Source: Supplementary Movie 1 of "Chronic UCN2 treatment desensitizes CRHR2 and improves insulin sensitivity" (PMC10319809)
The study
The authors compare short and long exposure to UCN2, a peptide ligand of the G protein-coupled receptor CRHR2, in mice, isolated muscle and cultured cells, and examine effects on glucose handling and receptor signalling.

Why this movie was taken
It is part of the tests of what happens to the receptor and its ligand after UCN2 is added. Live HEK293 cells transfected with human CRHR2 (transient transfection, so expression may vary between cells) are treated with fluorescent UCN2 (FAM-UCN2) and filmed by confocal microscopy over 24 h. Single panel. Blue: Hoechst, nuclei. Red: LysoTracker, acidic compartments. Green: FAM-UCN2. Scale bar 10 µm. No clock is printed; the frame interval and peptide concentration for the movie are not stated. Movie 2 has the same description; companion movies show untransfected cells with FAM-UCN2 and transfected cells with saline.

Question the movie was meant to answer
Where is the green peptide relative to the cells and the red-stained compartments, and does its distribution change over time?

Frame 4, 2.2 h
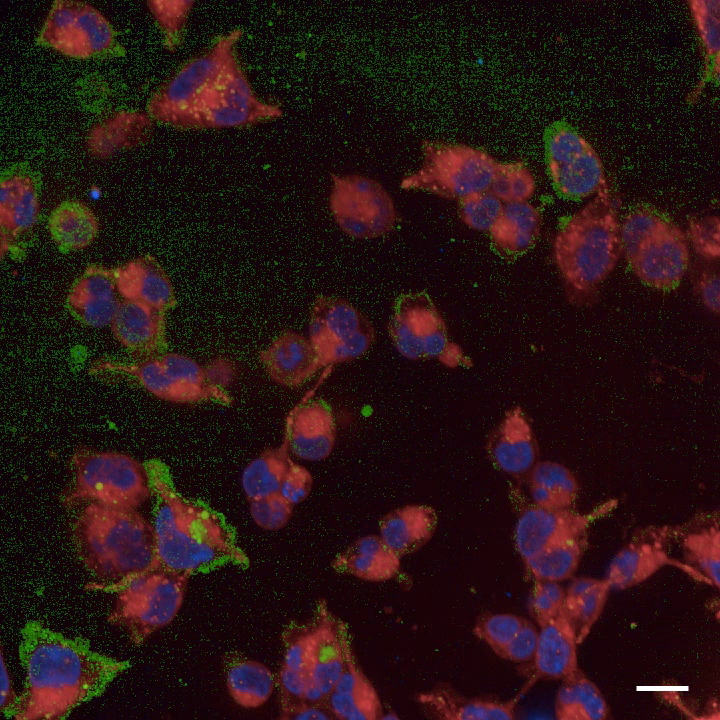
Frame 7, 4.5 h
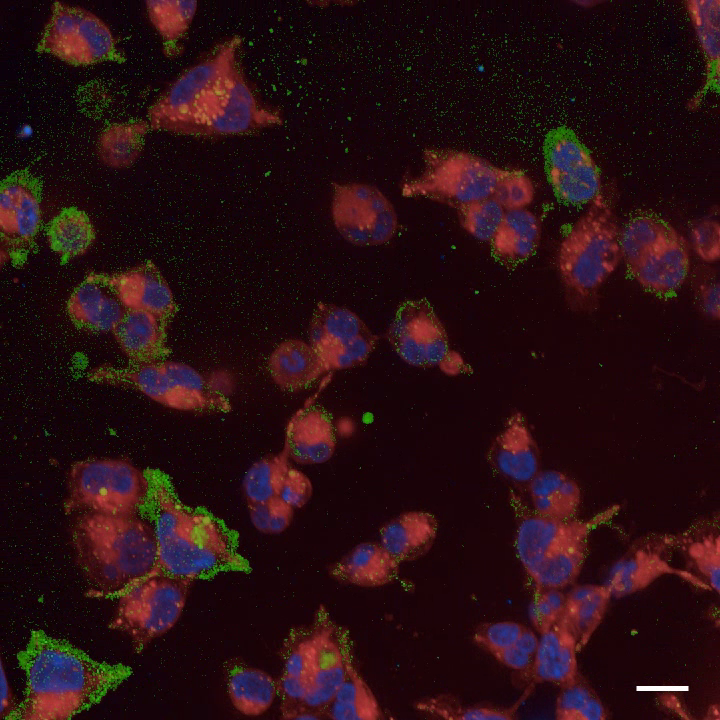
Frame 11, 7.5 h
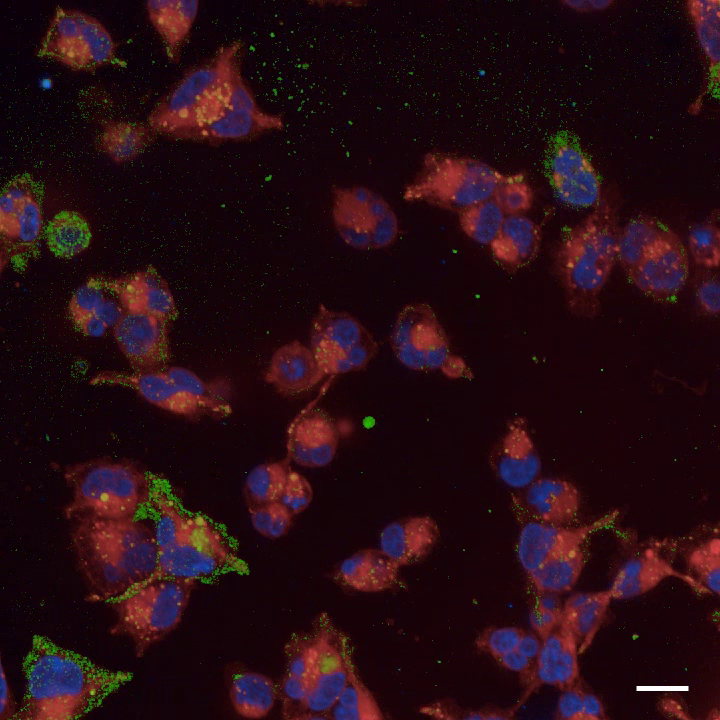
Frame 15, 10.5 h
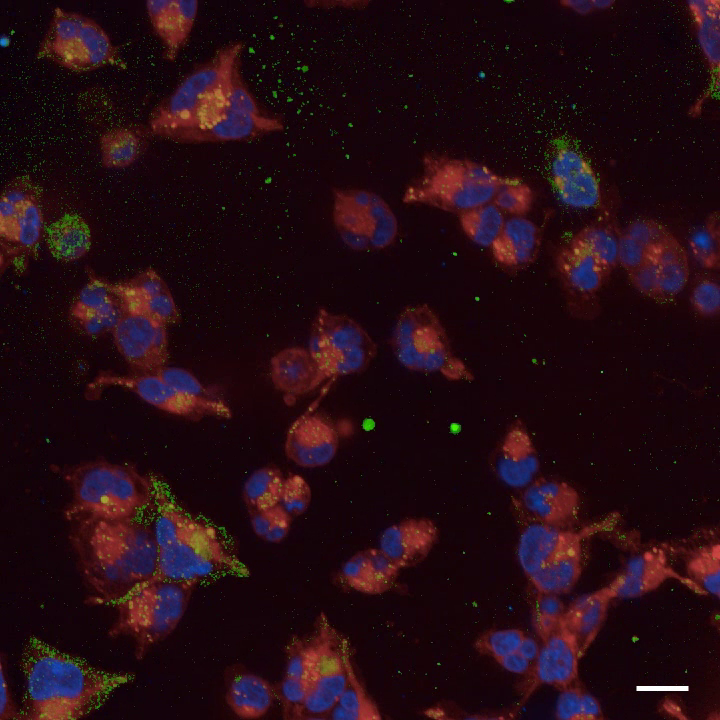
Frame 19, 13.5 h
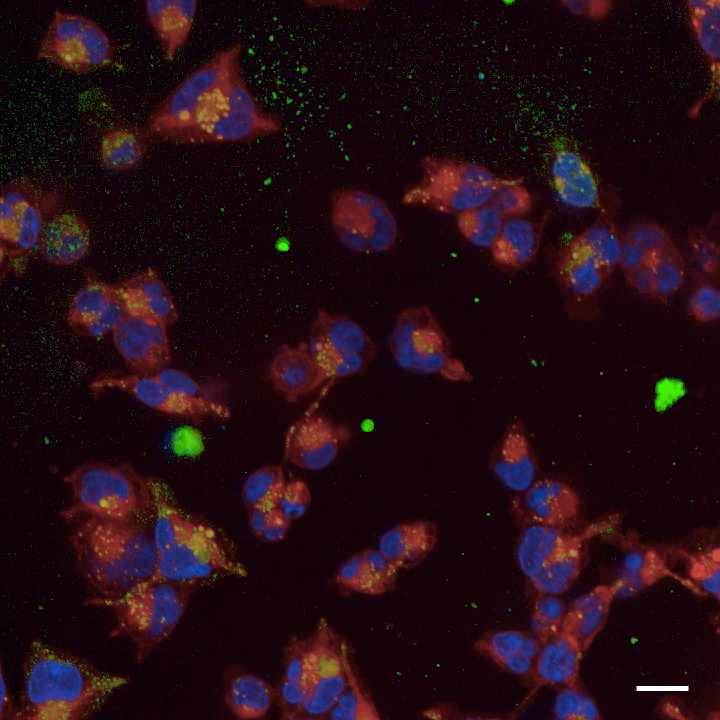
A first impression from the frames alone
Surface coat and internal filling are uncoupled between cells. Seen: the large cell never has a thick coat, yet a compact group of puncta overlapping LysoTracker builds beside its nuclei from about 4.5 h and is among the fullest at the end. The isolated round cell gains neither coat nor comparable puncta. The lower-left cells hold thick coats for hours. Known: surface ligand depends on binding, endocytosis, recycling and dissociation. Inference: cells may fall into at least three states, namely no receptor, modest receptor with fast uptake, and high receptor with saturated endocytosis (for example limiting arrestin or clathrin). Coat thickness would then be a poor measure of uptake. Pre-existing FAM-channel puncta in the large cell leave a contribution from autofluorescence or fluid-phase uptake.

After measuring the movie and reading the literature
Hormone coat poorly predicts how cells fill
In cells given a glowing hormone, the brightness of the early glowing coat is at best a weak guide to how much glow ends up inside, but the large cell offered as the striking exception did have a brief coat and filled about as much as the average trend predicts.

Untested first: receptor level, competition, fluid-phase uptake and endocytosis blocks cannot be read from these movies, so no cause or set of cell states is established.

Live cells carrying CRHR2 first gather fluorescent UCN2 at the surface and later hold it inside. Are the two stages uncoupled from cell to cell, as the large cell near the upper left was said to show?

The contrasts seen are mostly real. The round cell gains neither coat nor internal signal, the two lower-left cells hold thick coats for hours, and the large cell fills beside its nuclei. But the large cell is a poor example. Close up it has a thin coat at frames 4 to 11. That coat ranks 15 of 42 and halves within 2 h; gain per area ranks 13; residual from the trend is z = 0.01. Nearly half of its late signal equals what was there at the start, and the thick-coated cells are also among the fullest. So 0 of 1 named exceptions holds.

Across 42 cells in this movie early coat relates to gain with rho 0.44 (0.31-0.48 over settings and exclusions), R2 about 0.19. In 52 cells of the sister movie it is 0.21 with an interval including zero, and 0.08 once free edge is allowed for. There, 9 of the 17 lowest-coat cells gained more than 6, one with a striking 23. Weak coupling is thus better supported by Movie 2 than by the proposed cell. A warning: both controls, almost without coat, give rho 0.32 with automatic segments, so some of the positive relation may be measurement bias. Controls do show little coat and little gain.

Most gain comes after about 10 h, a median 72% and 82% of gaining cells' totals. In the large cell this follows the coat's disappearance, but in Movie 2 coats still stand at a median 66% of peak at 9-12 h. The simplest inference is that coat is a stock and filling an accumulated flow. Endosome delay, acid quenching of FAM, single-plane sampling and display scaling remain open. Saturation is weakly hinted at (rho 0.40, p = 0.054, 24 cells), and LysoTracker content does not explain filling.

The paper states the population sequence and shows this field in Fig. 4F; Supplementary Fig. 3 adds only dose curves. Slow ligand passage and differing recycling are known for related receptors. This is a modest new case of a known kind, limited to two movies.

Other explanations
1. Graded expression plus measurement limits (single section, neighbours, pH-sensitive FAM): about 0.35. For: the large cell is on the trend; cell 29 had a coat and no gain while its late red fell to 0.59 (focus loss); coat tracks free edge in Movie 2 (rho 0.57); control rho of 0.32 without a coat. Against: Movie 2 stays near zero after controlling for free edge (0.08) and in 39 cells with the most free edge (0.05); frame-to-frame reliability of coat and gain is 0.99, which does not exclude constant geometric bias.

2. Saturated endocytosis in high expressors: about 0.1, untested. For: slope 0.33; thick coats lasting 5-9 h. Against: peak versus half-decay is only rho 0.40, p = 0.054 (24 cells); the slope is lowered by scatter and selection of gainers; thick-coated cells are among the fullest. Recycling or rebinding fits equally.

3. Autofluorescence or fluid-phase uptake: minor for gain. For: puncta at 0 h in the large cell (46% of late signal) and a late rise in the saline movie (90th percentile gain 1.55). Against: 0 of 63 saline and 3 of 80 untransfected segments exceed the large cell's gain of 6.48, against 8 of 46 and 24 of 69. Equal display scaling between movies is unverified.

4. Lysosome content: LysoTracker puncta versus gain rho 0.08 and -0.10, not supported. Cell area versus gain is 0.19 in Movie 1 but 0.53 (p = 0.0001) in Movie 2, so size or segmentation matters there.

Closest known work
Nearest opened: PMC10319809 (source): same surface-then-acidic sequence as a population statement. Left as new: only the per-cell comparison in these two movies.

PMC4184569 (opened passages): PTH-EGFP and maximakinin-EGFP enter HEK 293a cells by their receptors and reach Rab7 compartments by 6 h rather than 3 h; receptors largely recycle while ligand moves towards lysosomes. Same slow ligand route; no per-cell coat versus filling in the passages read.

PMC7429481 (opened passages): exendin-4 and lixisenatide at GLP-1R are both rapidly endocytosed but recycle differently; ligand uptake during recycling is read as cumulative reappearance of receptor. Same stock-versus-flux principle; compares ligands, not cells.

PMC9001978 (opened passages): beta-arrestin is needed for CLR-RAMP internalisation in HEK293. Bears on the arrestin idea only.

PMC9681205 was opened with search terms and gave no match. PMC5913239 was seen in search only.

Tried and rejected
Automatic nuclear segmentation gave rho 0.25 (Movie 1), 0.08 (Movie 2) and 0.32 in both controls, but splits cells; I merged segments by hand in Movies 1 and 2 only, so the controls have no hand-merged comparison. The first measure without local background inflated the 1 h coat in the noisy upper left and was replaced. Coat loss versus gain: rho 0.14, not significant. Baseline green versus gain: 0.37 in Movie 1 and -0.67 in Movie 3, so subtracting the 0 h value itself biases gain, strongly in Movie 3. LysoTracker puncta: no relation. The focus ratio failed for some Movie 2 cells (missing values), so only 47 of 52 entered that check. Display clipping: green in the coat of cell 79 peaked at 182-210, below 255. Puncta overlap in the large cell did not support growing LysoTracker overlap: 46%, 49%, 47% and 30% of green puncta pixels lay on the brightest fifth of local red at 0, 4, 10 and 24 h; overlap is a visual reading.

